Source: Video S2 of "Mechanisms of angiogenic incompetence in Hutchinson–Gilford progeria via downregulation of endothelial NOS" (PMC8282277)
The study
The authors differentiate endothelial cells from human iPSCs of an HGPS patient (LMNA c.1824C>T, which produces progerin) and of his unaffected father (normal control), and compare their angiogenic behaviour in culture.

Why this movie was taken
It is one of two supplemental live recordings of iPSC-derived endothelial cells, normal and HGPS, in the Matrigel-based assay of angiogenic activity. The caption gives no details and no label names the cell line, so it is unsure whether these cells are normal or HGPS. Single greyscale panel that looks like transmitted light; no fluorescent marker is described. Cells were seeded in a 96-well plate (10,000 per well in the methods; the time-course text says 5,000) and imaged on a spinning disk system with a 10x objective at 37 °C and 5% CO2. The red clock runs from 0 to 18 h 15 min over 220 frames, about 5 min apart if evenly spaced. The X and Y arrows are each 70 µm.

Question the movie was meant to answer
How do the shape, position and arrangement of these cells change over about 18 h on Matrigel?

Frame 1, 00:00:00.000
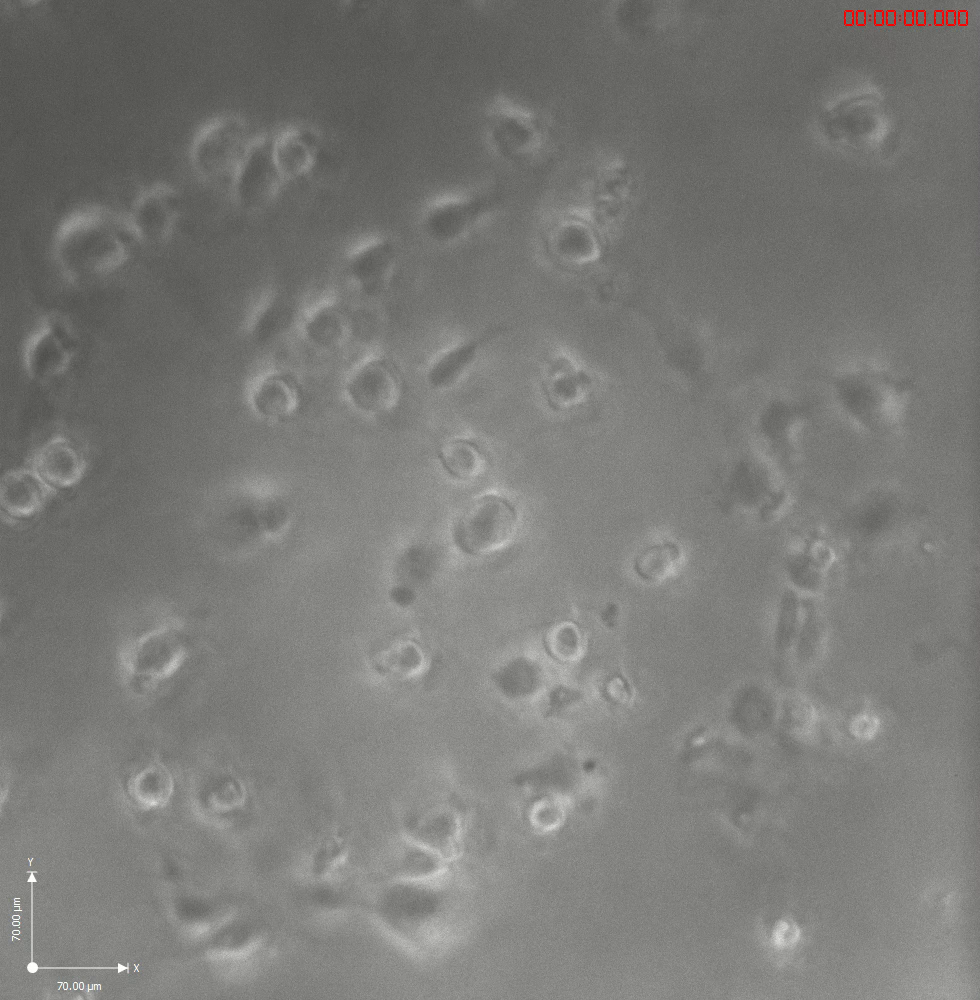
These are endothelial cells, made from human iPSCs, settling on Matrigel, a soft laminin- and collagen IV-rich basement-membrane gel. On such gels, endothelial cells typically attach through integrins, extend protrusions and pull on the matrix with actomyosin. That tension, along with soluble cues such as VEGF, is thought to guide neighbours toward each other, so that they line up into cords joined by VE-cadherin contacts and enclose cell-free meshes. The assay tests this self-assembly. Progerin, a lamin A that stays farnesylated and anchored in the nuclear envelope, could impair it by stiffening the nucleus or disturbing force transmission and gene expression, but nothing here shows whether these cells carry it.

At clock zero the population is still mostly unorganised. Most cells are round and refractile, single or in pairs and small loose groups, so they have spread little and exert little visible traction. A few near the upper centre have already polarised into tapered bodies with a thin tail, so attachment probably began before recording started. Toward the lower edge and along one side, cells lie close enough to touch, but no continuous cord links them. Cells blurred to different degrees probably sit at different depths on or in an uneven gel. Some small, bright or granular bodies may be dying cells or debris.

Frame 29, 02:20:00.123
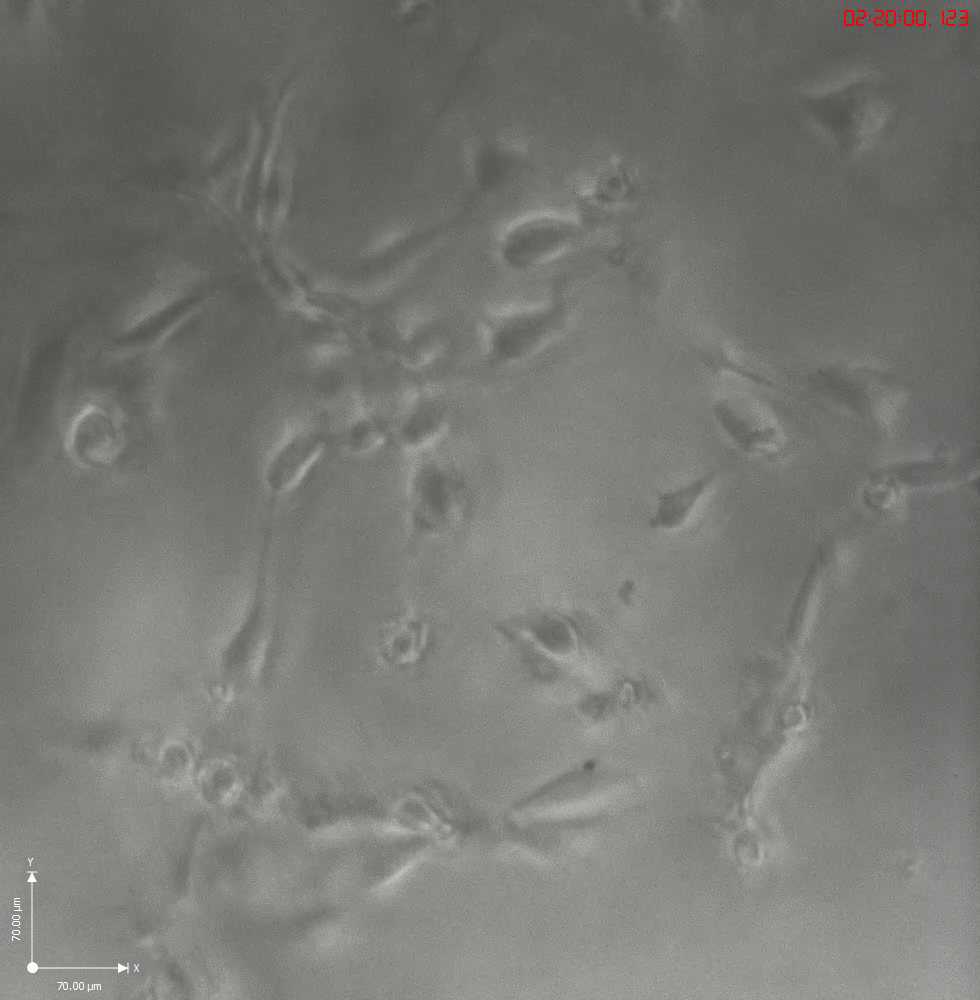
The endothelial cells have moved from attachment into polarised spreading and early cord assembly. Round cells have become spindles, probably as Rac/Cdc42-driven actin protrusions grip the gel and actomyosin tension aligns the cell body. At upper left, a trio of rounded cells has stretched into parallel spindles whose tails converge on the group below, a likely node. On the left, the lower of two separated cells lengthens toward its neighbour, and by 2:20 a thin process roughly 80 µm long spans the gap. Contact seems to come from directed extension more than from the bodies moving together, though the cue (matrix strain or soluble signals) is not visible.

Links are still reversible. A strand joining the upper-centre cells to the right-hand group was clear by about 1:10, then was lost as cells pulled apart, perhaps because tension outpaced junction or matrix anchorage. The cells at lower right hold a cord. Central cells polarised later, and a few remain round, so the mesh is partial.

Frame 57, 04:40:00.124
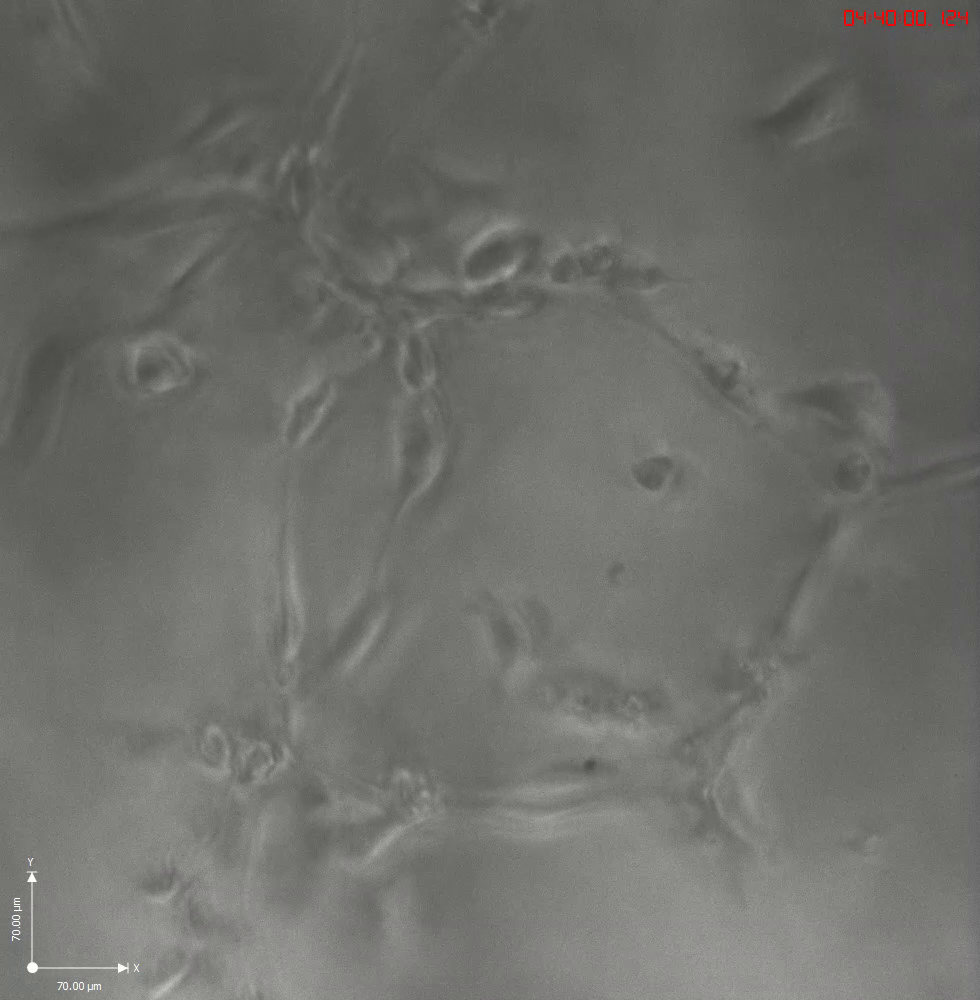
The endothelial cells have gone from scattered links to a nearly closed mesh, joining end to end as cords that surround a mostly cell-free space. The lost upper-centre to right-hand connection has re-formed: by about 3:10 elongated cells line the gap. It does not hold steadily. Between 4:00 and 4:05 its long cell shortens and lets go of the right-hand group, and by 4:40 only a thin strand on one side and a fine tip on the other span the gap again. So abrupt as a loss suggests recoil under tension, followed by renewed protrusion. On the left, the lower spindle also reaches the cluster below it, and cells along the lower side bridge toward the right-hand cord. The upper-left convergence has become a node with cords radiating outward, supporting the earlier guess.

A round cell inside the mesh polarises late, around 3:35. The lowest cell of the column hanging from the central node points a tip toward it, and by about 4:20 a thin process joins the two, so cells still find neighbours at a distance. Another interior cell loses its taper and stays round, perhaps for want of anchorage or contact. The left and right sides have each moved inward by about 25 µm, so body movement now adds to extension. This probably reflects actomyosin tension transmitted through junctions and gel, though migration could contribute.

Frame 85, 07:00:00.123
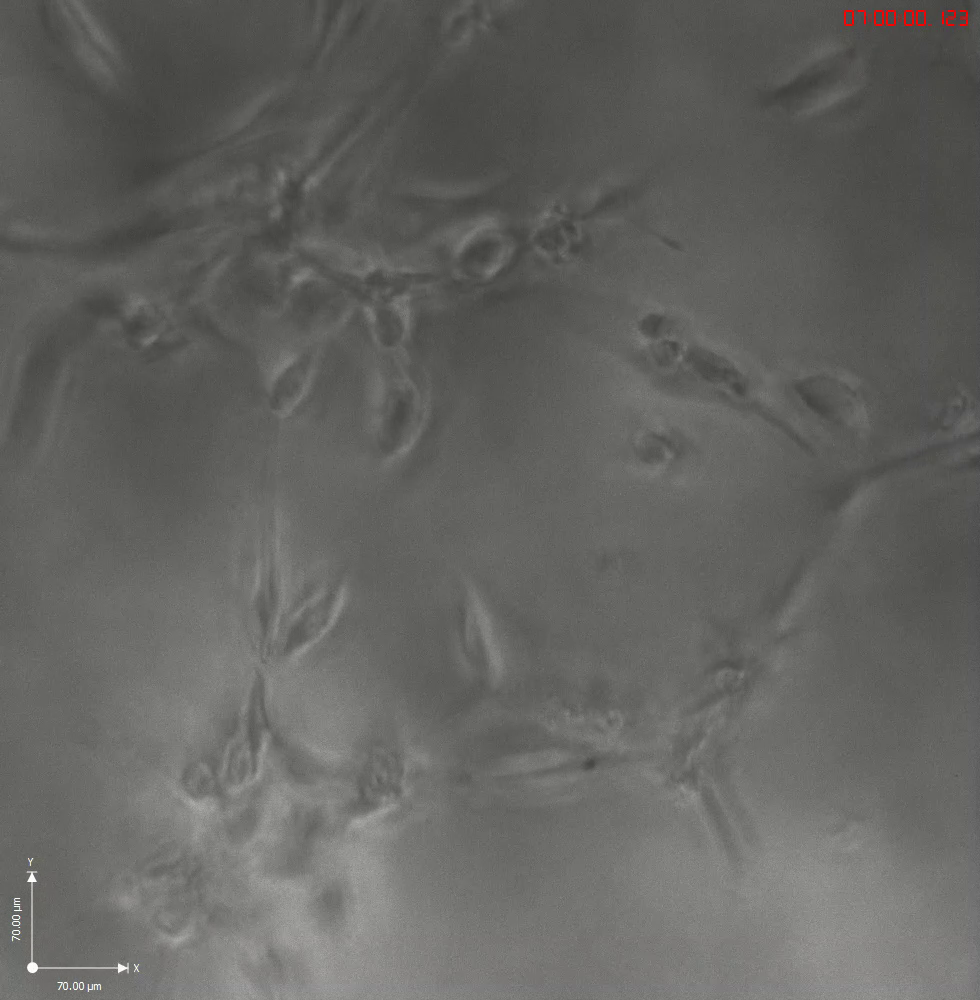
The endothelial mesh is remodelling rather than simply tightening: some cords hold while others break. The upper-centre to right-hand bridge, continuous at about 5:10, shortens and kinks by 5:20, then tears from the upper-centre group between 5:55 and 6:00. Its granular cells end up with the right-hand group, while the upper-centre group keeps a thin process pointing into the gap. This repeated loss suggests a weak link, where cell tension exceeds junction or matrix anchorage; gel failure or cell migration could contribute.

The cell below the central column switches partners. It stretches between column and left cord at about 6:20, loses the column between 6:25 and 6:30 while shortening into a compact, irregular body, and is a spindle again beside the left cord by 7:00. Rapid shortening and re-spreading fit released tension followed by new adhesion. On the left cord, the long process to the cell above thins to a thread by 6:30, while cells below taper up to a narrow junction. Several cells now pull on one point, which could either strengthen or overload it.

The right and lower cords persist, and a lower interior cell sharpens into a spindle, but another stays round.

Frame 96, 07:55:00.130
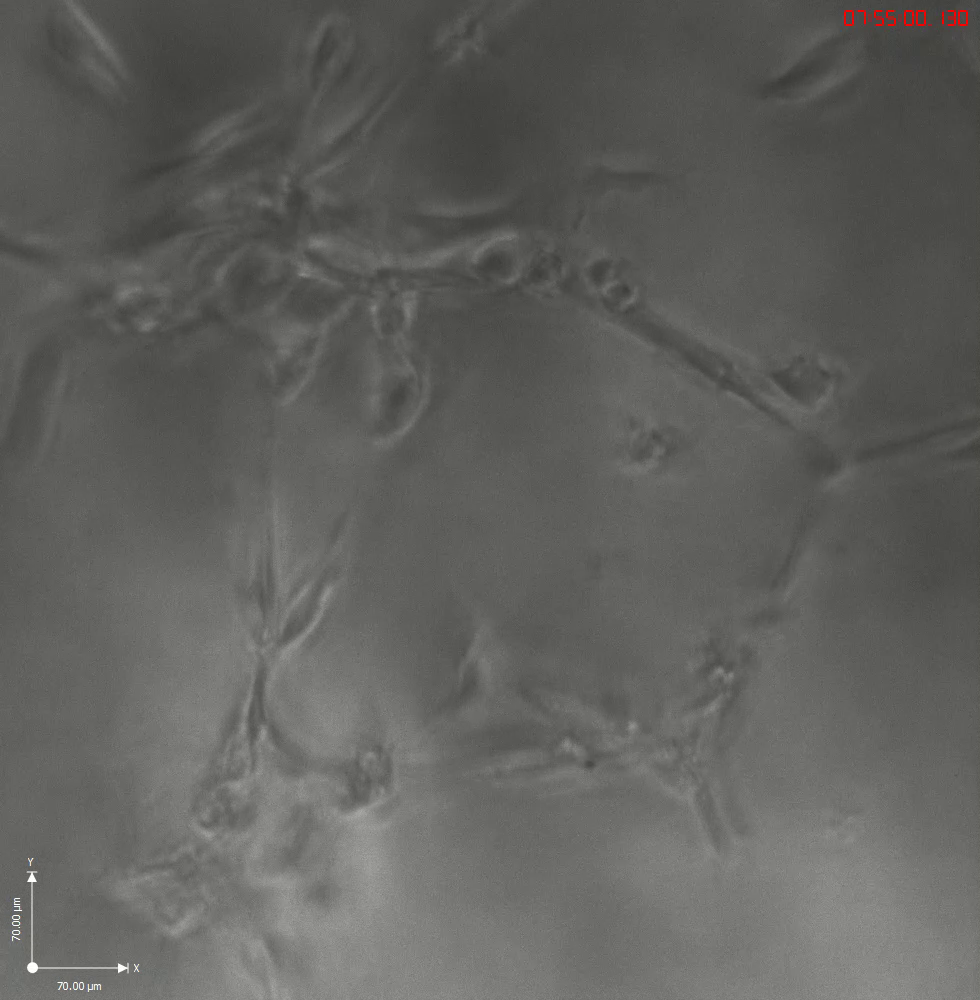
The endothelial cells are rebuilding the bridge that broke by 6:00, this time along a different line. Around 7:15 to 7:25 the tip of the upper-centre group swings down toward the right-hand group. Its old process stretches thin behind it and separates by about 7:35, leaving a fragment or small cell in the gap. Meanwhile the granular pair on the right advances roughly 50 µm, and the cell behind it draws out into a long, straight cord. By 7:55 the two sides appear to meet. Failed links thus seem to release cells to realign, probably through contractile pull plus renewed protrusion, though migration along strained gel could do the same.

The spindle beside the left cord sends a thin process back toward the column it had lost, without reaching it. The lower interior spindle becomes triangular and extends toward the lower cord, suggesting recruitment. The unattached round cell turns irregular, perhaps blebbing or trying to spread.

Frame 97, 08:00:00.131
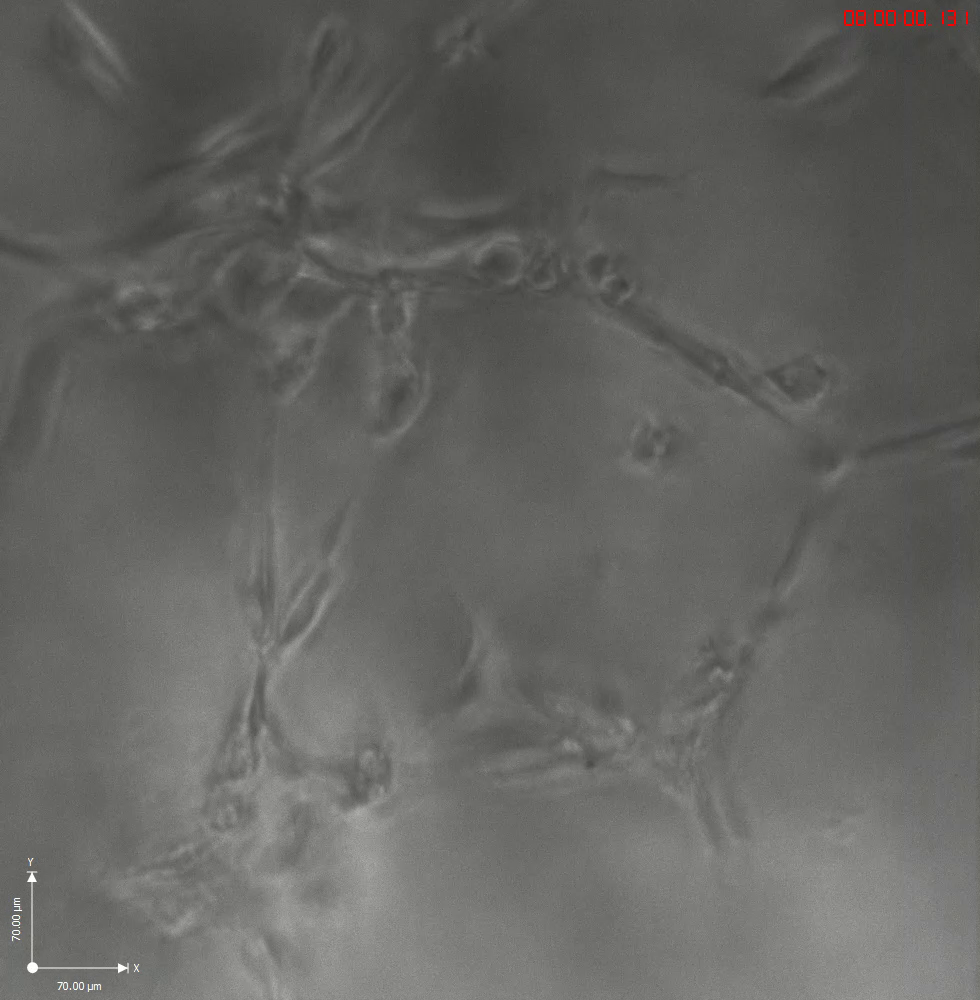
The endothelial network mostly holds its shape over these five minutes, so the rebuilt upper bridge survives its first moments under load. The rounded and granular cells from the two sides stay close together in line, but a narrow pale gap remains between them, so my earlier "appear to meet" is best read as close apposition, not a proven junction.

The clearest change is on the right-hand cord. The thin strand descending from the right node now runs more continuously into the lower-right group, and the small dark body between them lines up with it. This could be a cell aligning along the tension axis and reinforcing the link, although a slight focus shift could also make the strand look more complete.

The spindle beside the left cord keeps its thin process pointed at the lost column, still without clear contact. The triangular lower cell shows a fine upper tip, suggesting continued probing, while the isolated interior cell remains compact and unattached to any cord.

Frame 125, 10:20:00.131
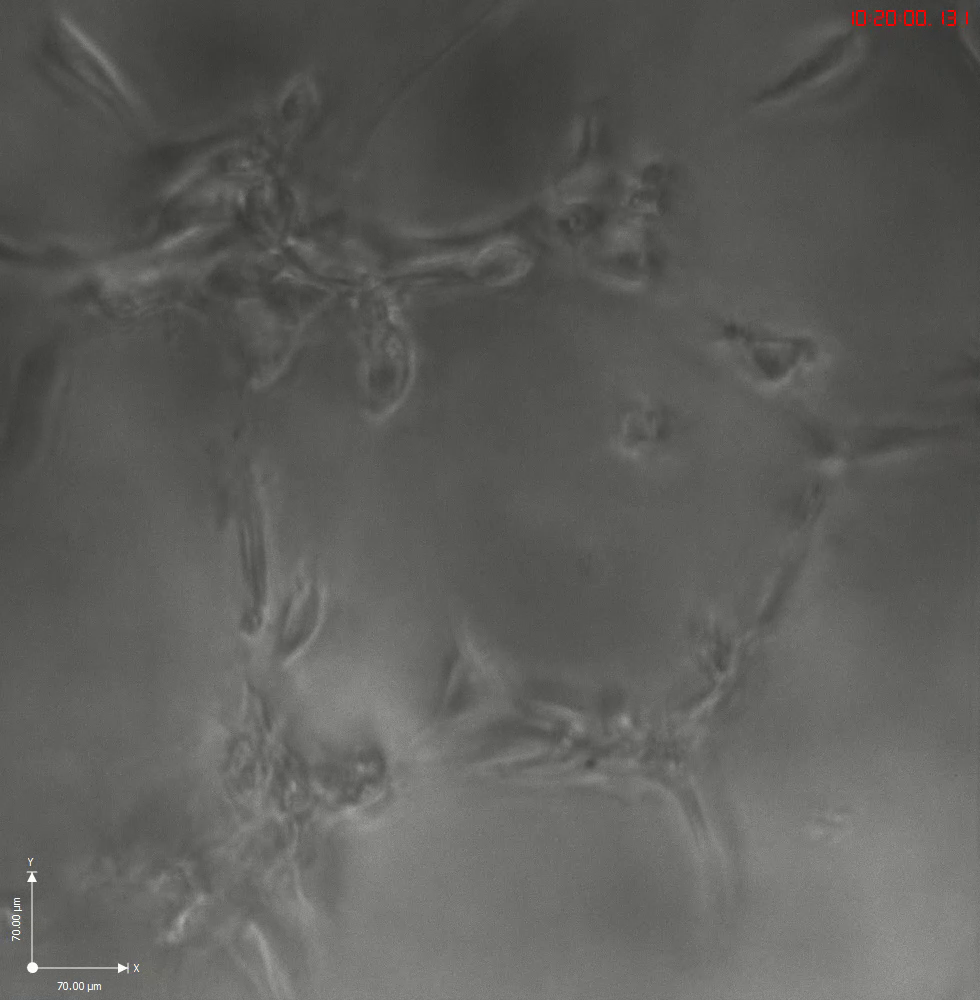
The endothelial network is shifting from bridging to local clustering: two long links fail while cells gather into compact groups. On the upper bridge, the granular cells from both sides come together in one cluster by about 8:30, so their apposition did progress. The cord cell behind them shortens and its tail leaves the right node by about 8:45, while the cell beside its far end rounds up separately. These two cells touch tip to tip again from about 9:50. Between 10:05 and 10:10 the cord cell snaps back into the cluster, leaving its partner as a short, angular body with a beaded process still pointing across the gap. Contractile recoil after lost anchorage would explain a change this fast. In comparable Matrigel cultures, long narrow clusters also break and retract (PMC6834294).

On the left cord, the upper spindle lets go of the narrow junction by about 9:00, keeping a blunt, rounded end, and the thread to the cell above it is left slack and beaded. Its neighbour, which withdrew its long process by 8:20, keeps a thinning tie to the cells below until about 9:45. Strain probably concentrated at that weak point. Below, cells pack together, and upper-left spindles draw into their node, leaving a fine strand.

The lower cord holds, perhaps because several cells share its load.

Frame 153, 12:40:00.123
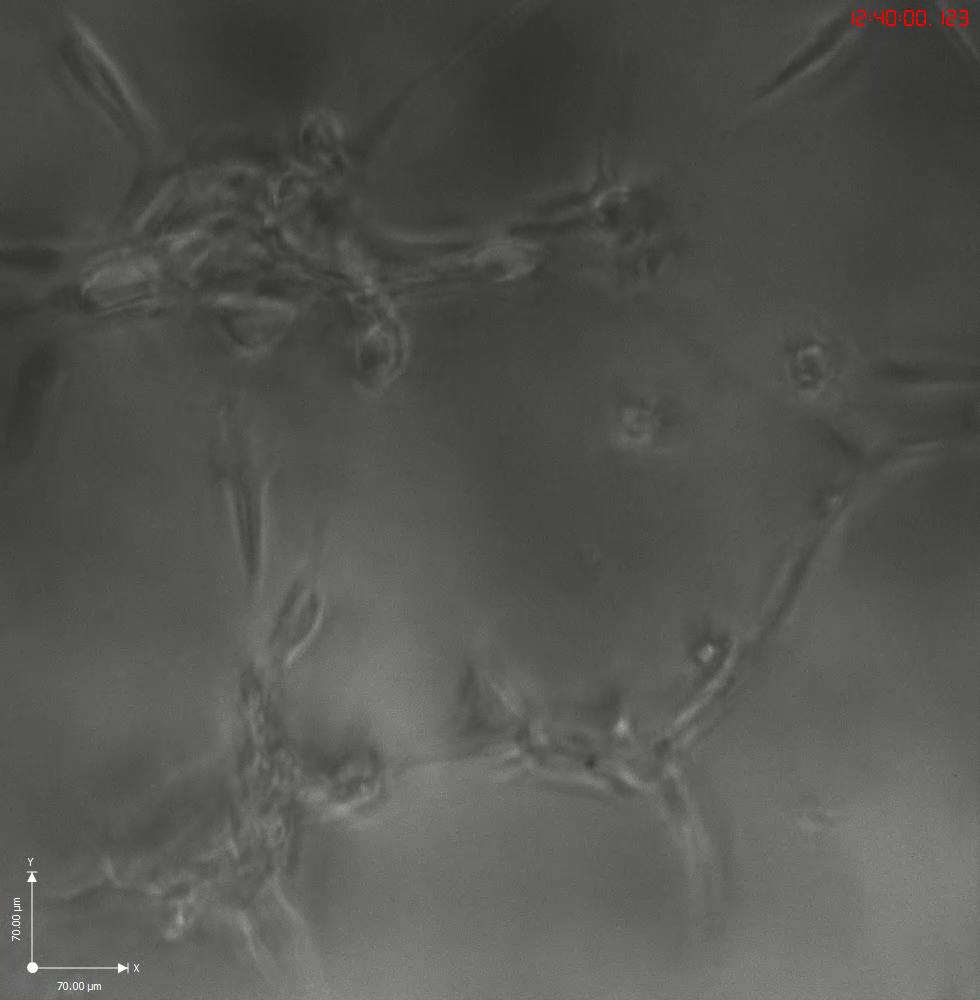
The endothelial cells are consolidating into dense nodes joined by fewer, tighter cords, while cells without a firm link lose their spread shape. The right-hand cord straightens and becomes more even as its upper node moves about 13 µm outward, away from the mesh interior, as expected if outside cords pull harder than the cells inside. The lower cord still holds, but its cell bodies draw toward the right and leave only a thin, taut strand to the lower-left cluster, so this could be the next weak point.

The stranded cell of the failed upper bridge rounds up by about 10:55, spreads a little around 12:00 and is round again by 12:40. A faint strand still crosses the gap from the cluster to the right node, perhaps a thin process or a line of strained gel. The cluster points a process along it from about 11:05 to 11:35, then withdraws and compacts, so no cell bodies close the gap. Rounding probably reflects lost adhesion and tension; early death is possible but unproven.

Rounding can be reversible: the cell beside the left cord loses its tip contact with the cluster below, is round from about 11:20 to 11:35, re-elongates by 11:45, and then angles its lower tip toward that cluster again. Division is unlikely, since no second daughter appears.

